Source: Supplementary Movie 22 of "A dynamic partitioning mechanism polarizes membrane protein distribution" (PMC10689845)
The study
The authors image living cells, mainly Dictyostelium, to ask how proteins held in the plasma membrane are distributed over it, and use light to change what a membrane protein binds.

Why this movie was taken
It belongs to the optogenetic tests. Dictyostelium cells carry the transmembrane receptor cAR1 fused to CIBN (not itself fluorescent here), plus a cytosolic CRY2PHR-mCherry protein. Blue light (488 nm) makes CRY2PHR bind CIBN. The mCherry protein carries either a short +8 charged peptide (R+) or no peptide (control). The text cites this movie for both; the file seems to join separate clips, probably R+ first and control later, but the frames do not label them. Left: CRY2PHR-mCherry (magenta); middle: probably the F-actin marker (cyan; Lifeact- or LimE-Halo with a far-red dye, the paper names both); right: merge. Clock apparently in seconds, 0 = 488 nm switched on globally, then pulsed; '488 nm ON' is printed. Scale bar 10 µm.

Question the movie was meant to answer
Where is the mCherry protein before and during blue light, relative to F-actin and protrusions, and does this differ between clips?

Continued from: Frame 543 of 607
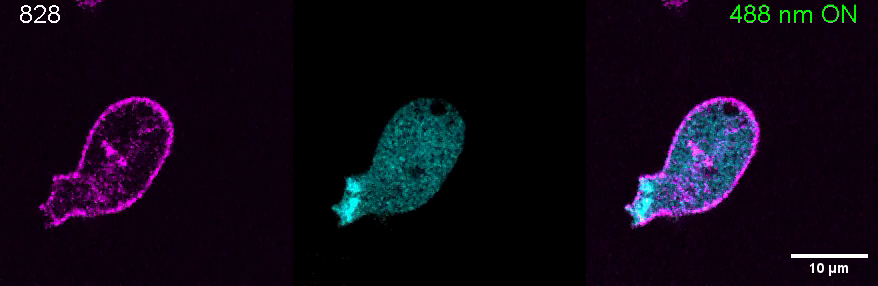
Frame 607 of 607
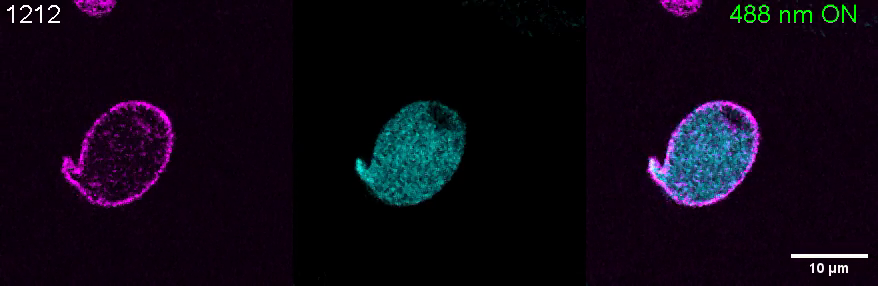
The control cell's main front shuts down after 828 s and the cell rounds up, with the empty cAR1 complex around nearly its whole outline. F-actin is no longer enriched on the body edge by 888 s, and the former front keeps a rim, though grainier at 888–960 s. The complex never has to refill a cleared front, unlike in the R+ cells.

Protrusive activity continues elsewhere. A doubly labelled piece beside the old front, first seen apart from the cell, is joined to it by a thin stalk at 900–912 s and withdraws by about 960 s, so it is a finger partly out of focus. A second piece appears near the vacuole end at 984 s, becomes an F-actin ring by 1008 s, fills in, shrinks and is gone by 1092 s. It is probably a cup on another of this cell's protrusions, since the neighbour shows almost no F-actin marker, but no connection is seen; its rim carries CRY2PHR-mCherry too. By 1212 s a small, hooked, F-actin-enriched protrusion is strongly lined by CRY2PHR-mCherry, although folding may add to that. The vacuole shrinks and enlarges repeatedly, consistent with contractile vacuole cycling.

Overall, two R+ cells sort the complex away from fronts and one control cell does not. This supports peptide charge as the cause, with only one control cell shown.

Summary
Dictyostelium fires local F-actin protrusions that spread, compete and shut off, while the remaining cortex stays quiet. In all three recorded cells, this activity preceded blue light, and CRY2PHR-mCherry was cytosolic with no rim. Light then moved the protein onto cAR1-CIBN within 12 s in every cell, with or without the peptide.

In the first cell, almost certainly R+, the complex formed a rear crescent within about a minute. It then left new fronts and refilled old ones: one former front refilled by 516–528 s while the opposite one stayed empty, both fired again until about 590 s, the complex nearly encircled the cell by 612 s, was interrupted by a front at 900–972 s, and closed a small gap by 1032 s. F-actin-rich edges carried about 0.4 of the quiet-edge signal, against about 1.0 before light. The second R+ cell repeated the sorting from 36 to 468 s, including depletion on a spike at 132 s and on a cup-like ring at 216 s.

The empty control protein stayed around the outline at about 1.0 of the quiet-edge signal, including active fronts at 204–384 s and 756–828 s, a closing cup at 708–732 s, and the rounded cell at 888–960 s; one weakening front dipped to about 0.6–0.8 at 552–600 s and recovered. Probably the +8 peptide prolongs the complex's stay on more negative, back-state inner leaflet, while diffusion redistributes it. Surface charge was not imaged.

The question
Before light, the mCherry protein is cytosolic in every clip, entering protrusions without clear enrichment (frames 23, 247, 391). During light, the R+ complex lines quiet membrane and is depleted where F-actin is high (frames 139, 223, 299). The empty complex lines both quiet membrane and F-actin-rich protrusions (frames 439, 469, 523, 607), so the clips differ.

The movie answers clearly for localisation in these cells, but only partly for cause. There is one control cell, its fronts are often narrow, and folded membrane could brighten them. In the second R+ cell, thin F-actin-rich edges already held less mCherry before light (about 0.6 of quiet edges), so its rear crescent is the better evidence. The clips are assigned by title cards and elimination, and the receptor and inner-leaflet charge are not shown directly.

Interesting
First, complex return lags F-actin loss by a variable time in the first R+ cell. Some former fronts refilled within about 12–24 s (by 516 and 612 s), one took a minute to refill even partly (after 828 s), and one stayed empty through a pause of roughly 36 s near 300 s. Front size alone does not explain this; perhaps front signalling or low inner-leaflet charge outlasts F-actin at some sites. I am fairly sure of the variation, unsure of its cause. Photobleaching recovery at former fronts, imaged with a charge or PI(4,5)P2 sensor, would separate diffusion from charge recovery.

Second, an F-actin ring in the second R+ cell carried little complex and was followed by a bare vacuole, whereas the control cell's cup was lined by the empty complex on both lips. Macropinosomes may therefore form from membrane already depleted of back-retained proteins, sparing these from uptake. This is tentative, with one clear cup of each kind; volumetric imaging with fluid dextran would test it.

Third, a patch inside each cell became labelled on recruitment, and in the first cell it came to lie against the membrane where a second arc of complex later formed. It is probably cAR1-CIBN in ER or Golgi, possibly joined later by endocytosed receptor. I am fairly sure of the patch, unsure of its identity or of any delivery to the surface; organelle markers and pulse-labelled surface receptor would distinguish these.

